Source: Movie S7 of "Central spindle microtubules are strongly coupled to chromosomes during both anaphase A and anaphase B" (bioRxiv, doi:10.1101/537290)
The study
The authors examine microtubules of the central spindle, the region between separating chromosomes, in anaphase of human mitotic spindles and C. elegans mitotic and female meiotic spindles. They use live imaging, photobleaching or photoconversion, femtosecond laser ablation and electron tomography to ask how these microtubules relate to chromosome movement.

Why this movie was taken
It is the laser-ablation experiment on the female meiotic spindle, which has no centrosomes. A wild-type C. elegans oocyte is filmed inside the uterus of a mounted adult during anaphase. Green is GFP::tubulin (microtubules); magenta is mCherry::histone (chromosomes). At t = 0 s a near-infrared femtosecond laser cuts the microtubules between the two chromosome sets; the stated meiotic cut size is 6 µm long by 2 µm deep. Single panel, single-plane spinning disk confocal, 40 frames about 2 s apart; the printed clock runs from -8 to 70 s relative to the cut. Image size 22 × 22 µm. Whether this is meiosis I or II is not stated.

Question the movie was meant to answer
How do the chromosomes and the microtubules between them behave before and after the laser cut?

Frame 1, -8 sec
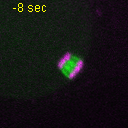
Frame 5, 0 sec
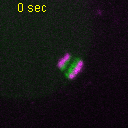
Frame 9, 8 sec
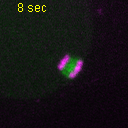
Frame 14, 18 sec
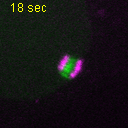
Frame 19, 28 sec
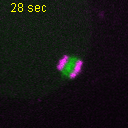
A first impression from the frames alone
The array spans the gap again within 4-8 s, but separation resumes only at about 18 s. Frames: the tubulin-poor gap is nearly gone by 4 s and spanned by 8 s, yet the sets keep approaching until 10-12 s and hold until 18 s. They then restart at about the speed seen before the cut. Inference: refilling with tubulin and regaining pushing function may be separate steps. New microtubules may first resist compression (stall) and push only after crosslinkers or sliding motors rebind. Fast exchange of bleached tubulin could also make the refill look earlier than real mechanical repair.

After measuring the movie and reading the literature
Cut spindle looks bridged before it is refilled
After a laser cut between two separating chromosome sets in one worm egg, the dark gap disappears within about 6 seconds, but the tubulin signal there is then only about half recovered and keeps rising until about 14 to 20 seconds, close to when the chromosomes start moving apart again.

The tests that would decide the mechanism cannot be run here: no second meiotic cut, no labelled crosslinker, no matched bleaching, no tomography of cut spindles. What follows is one meiotic spindle plus three mitotic cut movies.

In this oocyte the two chromosome sets are separated by a dense array of short microtubules, and the laser removes a strip of it at 0 s. The reader saw the strip bridged again within 4-8 s while the chromosomes restart near 18 s, and suggested that filling and regaining pushing function are separate steps.

The observation holds. The dip in tubulin falls from 52% of the flanks to 3% at 4 s and is gone from 6 s. The sets approach from 2.71 to 2.47 µm, hold from about 10 s and restart at 16.5 s (95% range 15-18 s) at about the speed before the cut.

The interpretation does not follow. A vanished dip is not a restored array. In 7 of 7 ways of drawing the measured zone, no more than 33% of the loss regained by 20-40 s is back at 4 s and no more than 60% at 8 s. Most of the apparent delay is therefore time in which tubulin is still returning.

What is left is unresolved. In the narrow central strip the signal is complete at 14 s, slightly before restart, which would suit a short extra step. In wider zones it is still rising. Restart minus the 80% time has medians from -5.1 to +4.4 s depending on the zone.

The other cuts between chromosomes (2 of 2, mitotic) also stop and restart, at 18.5 and 21.5 s, with 72% and 62% of fitted recovery. Neither shows a finished refill followed by a wait. They also show that restart does not need a full refill, so I do not claim a density threshold. Cuts outside the chromosomes cause no pause (1 of 1).

Part of the refill may be exchange of bleached tubulin: turnover in the metaphase I spindle has a half-time near 5 s, as here. The reversal of the chromosomes argues that microtubules were really cut, but does not say when they were mechanically repaired.

The source paper is the nearest known work: it reports the stop, the restart after approximately 20 s and presumed repair, with the three ablation figures opened. Only the refill time course is additional. The paper calls the response a cessation, while this example shortens by 0.25 µm.

I give gradual refill 70% and a distinct later step 12-15%.

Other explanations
1) Two steps, polymer then crosslinker or motor loading: a lag of a few seconds is not excluded (central strip) but depends on the zone chosen and nothing labels such a protein; about 15%.
2) Exchange of bleached tubulin makes the refill look early: metaphase I FRAP half-time is 4.9±3.4 s in the same kind of spindle, similar to 5.2-6.8 s here. It may supply much of the refill and cannot be separated from regrowth. As the sole effect of the laser under 5%: the sets reverse here, and in the paper's bleaching experiment chromosomes kept moving (0.3±0.1 µm/min, n=6). Against this comparison, that speed is below the 0.7±0.1 control speed of the ablation set; whether both use the same distance definition is not stated in what I read.
3) Uncut tubulin moving into plane after a 2 µm deep cut: untestable in one plane; about 10%.
4) Approach of the sets closing the gap: only 0.14 µm by 4 s, when the dip had fallen from 0.52 to 0.03; contributes, not sufficient alone (inference).

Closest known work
Nearest: source preprint 10.1101/537290 (opened): same pause, same approximately 20 s restart, same repair explanation. Left as new: only the refill time course in one meiotic movie.
PMC5684144, Laband 2017 (opened): central-spindle ablation in the worm oocyte blocks segregation within seconds; 20 s imaging interval; no recovery, as summarised by the source.
PMC8225387, Lantzsch 2021 (opened): metaphase I turnover half-time about 5 s, so refill on this scale is expected; no cut-and-recovery experiment in the passages read.
PMC10634869 (abstract only): KLP-19 and midzone dynamics in C. elegans; a lead only.

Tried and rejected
Tilt or sideways slip as the cause of the approach: rejected, same curve along the plate normal. Saturation and background drift: rejected. Dip measure validated on the cut and pre-cut frames. My first wording, that chromosomes restart when the array is nearly full: dropped, because S5 and S2 restart at 72% and 62% of fitted recovery and the S7 value depends on the zone. A lag estimate between refill and restart: tried with seven zones and bootstrap, not resolvable. Claim that Fig. 6B shows stalled chromosomes at +10 s: dropped, not measured. Restart speeds in S2 and S5 are lower than my pre-cut slopes (5.4 against 7.8; 1.75 against 4.7 µm/min), unlike S7; anaphase also slows without a cut, so not interpreted. In S5 my 2-12 s fit still gives +1.1 µm/min, so its stop is less sharp than in S2 and S7.

